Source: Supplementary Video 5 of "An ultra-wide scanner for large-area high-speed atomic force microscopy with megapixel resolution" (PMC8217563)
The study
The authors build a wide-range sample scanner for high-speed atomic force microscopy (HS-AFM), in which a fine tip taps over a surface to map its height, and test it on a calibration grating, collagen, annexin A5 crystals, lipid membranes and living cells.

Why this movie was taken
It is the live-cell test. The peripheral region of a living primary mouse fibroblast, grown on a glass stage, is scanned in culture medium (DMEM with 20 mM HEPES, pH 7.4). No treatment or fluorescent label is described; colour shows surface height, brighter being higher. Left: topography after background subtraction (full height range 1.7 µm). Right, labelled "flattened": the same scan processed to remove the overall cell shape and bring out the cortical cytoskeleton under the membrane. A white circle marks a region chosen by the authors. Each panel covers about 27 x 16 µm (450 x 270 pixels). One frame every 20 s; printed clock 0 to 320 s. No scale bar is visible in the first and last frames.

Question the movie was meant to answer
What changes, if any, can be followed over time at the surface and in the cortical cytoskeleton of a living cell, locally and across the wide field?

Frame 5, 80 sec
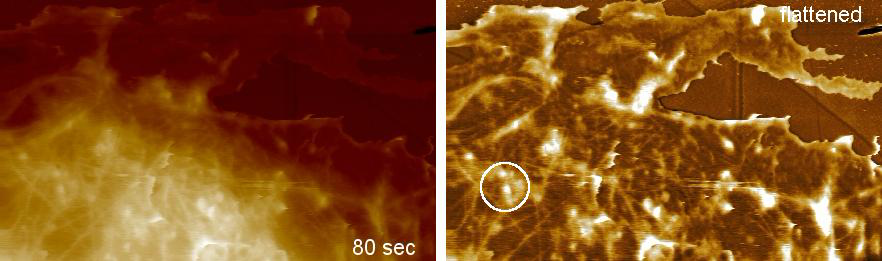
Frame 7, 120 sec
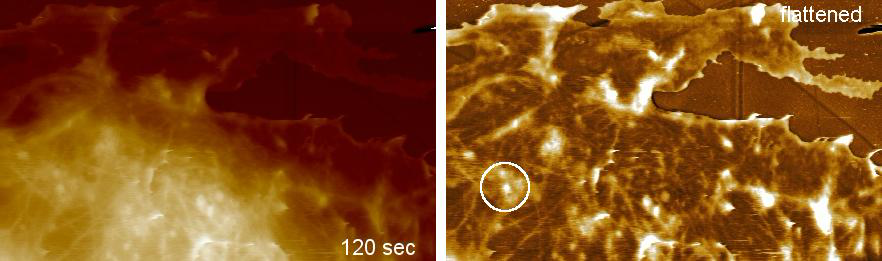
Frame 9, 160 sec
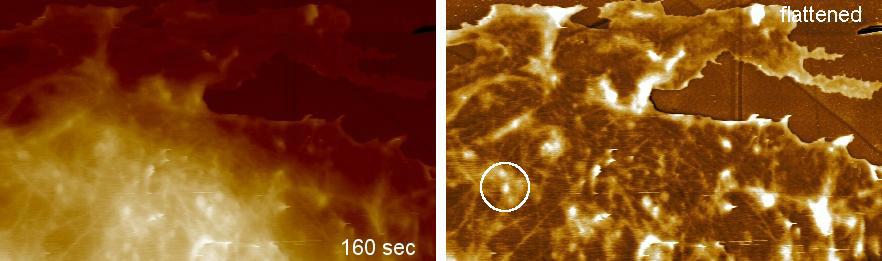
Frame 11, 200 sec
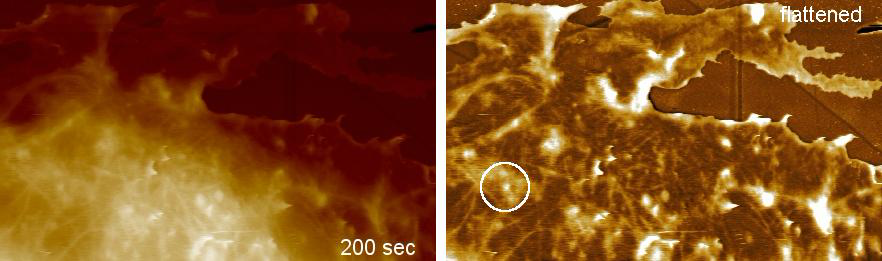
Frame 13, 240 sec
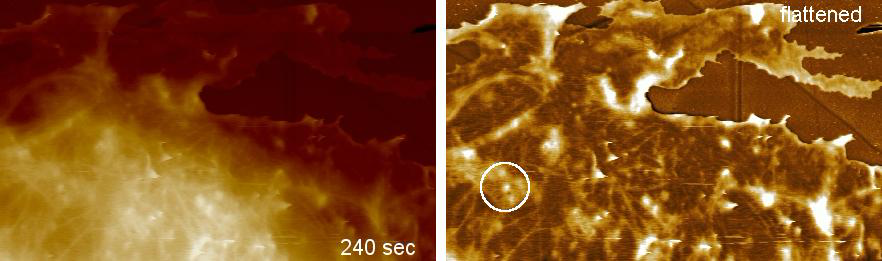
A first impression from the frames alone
A spot raised for about three minutes is replaced within one scan by a pit at the same place, which then refills only partly. The frames show a compact spot about half a micrometre wide from 60 to 240 s. At 260 s a sharp hole replaces it, set in a depression a little over 1 µm wide; the core softens by 280-300 s and a broad depression remains at 320 s. The pit is also seen in the unflattened topography, so flattening did not make it. The spot barely changes in the two scans before, so the switch is abrupt. Known: ordinary fusion pores and clathrin-coated pits are smaller than this. Inference: a large compartment docked under the membrane may have emptied and collapsed, a macropinocytic cup may have opened, or the tip may have broken a stiff or protruding spot and the cell repaired it. A raised spot is also where the tip would press hardest, so tip damage is a serious rival.

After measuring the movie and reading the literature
A bump on a living cell becomes a pit
On one living mouse fibroblast, one half-micrometre bump that appeared within a 20-second scan and stayed for three minutes was replaced within one scan by a pit about 320 nm deep at the same place, whose core then grew shallower while the missing volume stayed about the same; nobody can tell from this movie whether a compartment opened, the cortex gave way or the scanning tip broke it.

First, what could not be tested: no retrace, force series, damage dye, cargo or actin label exists for this movie, so the cause is open. The event is one spot in one cell in one movie.

What is seen is firm. Between 40 and 60 s a bump about 0.45 µm wide rises 109 nm at a place that was level or slightly low. It stays 72-105 nm above its annulus for ten scans. By 260 s its centre lies 323 nm below the surround. The next largest local fall anywhere in the movie is -119 nm against -331 nm here. Of 82 isolated compact spots tracked, 25 of them for at least eight scans, one became a pit. It is in the unflattened heights and lasts four scans.

The phrase 'refills only partly' needs care. The core rises 139 nm in the next minute, but the half-depth area grows from 0.245 to 0.395 µm2 and the volume missing within 0.9 µm is 0.22 µm3 at 260 s and at 320 s. Within 0.5 µm there may be a small recovery, 0.155 to 0.127 µm3, about two null SD.

The paper shows the event in Fig. 5 and calls it likely clathrin-mediated endocytosis; the passages I read do not discuss the bump. The nearest paper opened, PMC5953504, describes pits of 150-400 nm that grow over 40-280 s and are closed afterwards by a 38-nm swelling. Order, size and speed differ here, so that label is poorly supported.

Two accounts are about equal. The tip may have broken a protruding spot (about 33%): tip speed, about 0.76 mm/s by arithmetic, is of the order at which the authors saw vesicles rupture, and a 75-nm row step lies inside the pit at 260 s. That step could be just the wall, but my row test missed a known offset, so I withdraw it as evidence against damage. Against damage, the spot survived ten scans and other spots did not invert. Or a compartment opened and collapsed (about 32%): sizes fit and missing volume equals a 0.75-µm sphere, but the bump itself held only 0.045-0.085 µm3 and lysosome pores in mouse fibroblasts were under 30 nm. Cortical failure with the tip sinking deeper is next (about 20%); rim recoil was not seen, in a weak test.

Scanning at several tip forces with a damage dye, a luminal marker and an actin label would separate these. Until then the bump-then-pit sequence is real and its cause unknown.

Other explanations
(1) Tip-induced rupture of a protruding spot, about 33% (raised after the row test proved weaker). For: tip speed about 0.76 mm/s by arithmetic, same order as in Movie 2, where tip-induced vesicle rupture is reported above 375 lines/s (1 µm scan); a 75-nm row step inside the pit at 260 s; no force, retrace or error data. Against: ten earlier scans left the spot intact; only 1 of 82 compact spots inverted; line-streak counts not raised at 240-260 s (134, 162; range 102-268). A delayed break is not excluded.

(2) Failure or disassembly of an actin-rich cortical patch, with the tip sinking deeper, about 20%. For: filament surroundings; pit widens while volume stays near constant. Against: no clear outward recoil of rim landmarks (noisy by 1-2 px).

(3) Macropinocytic or other large cup, about 7%. For: size. Against: no raised rim and no ring rise.

(4) Clathrin-mediated endocytosis, the authors' reading, about 6%. For: pit and swelling at one site are known. Against: known HS-AFM pits 150-400 nm, growing over 40-280 s, with a 38-nm swelling after the pit; re-opening closes for 10-70 s and rarely follows capping. Here: 0.56 µm, opened within one scan, bump first for about 200 s.

(5) Pure imaging artefact, about 2%: lasts four scans and is in both panels.

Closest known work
Nearest opened by passages: PMC5953504, HS-AFM with confocal of clathrin pits in COS-7. Same: pit and swelling at one site in a live cell. Different: 150-400 nm, gradual growth, swelling follows the pit. Left as new: bump first, about 200 s, then a 0.56-µm pit within one scan (n = 1).
PMC8217563 (source, opened by passages): same event, read as endocytosis; bump printed but not discussed in the passages read.
PMC10393992 (opened by passages): bulge closes the pit.
PMC4348644 (opened by passages): pits open and close at the same area, lifetime 31.5 s, dynasore-sensitive.
PMC12478160 (opened by passages): softer cantilever because scanning can disturb the surface; actin bulge closes pits.
PMC439782 (opened by passages): lysosome fusion pores <30 nm in mouse embryonic fibroblasts.
Not opened, abstract/title only: PMC6593877 (SICM of clathrin pits), porosome reviews. Papers outside open PMC were not searched.

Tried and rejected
Dark dot at 240 s as precursor pore: -24 nm, lowest 0.3% of cell pixels, but chosen after looking, similar at 60 s (-20 nm) and about 0.3 µm from the core. 
Bright patch up-left as a linked event: unflattened height rose slowly 1155 to 1273 nm over 0-240 s and only +18 nm at 260 s; the flattened panel jumps +39 nm, probably the opening filter responding to the new minimum. A small real change is not excluded. 
Rim recoil: inconclusive. 
Row-break test as proof against tip damage: withdrawn, since a 75-nm step exists in the pit and the positive control failed. 
Whole-pit refilling: not supported, though core volume recovers slightly. 
Spot volume against pit volume: the spot rise was 0.045-0.085 µm3 depending on reference, null SD about 0.03, well below the 0.22 lost, so the bump alone cannot supply the missing volume. 
Second pit in this movie: none of this size.

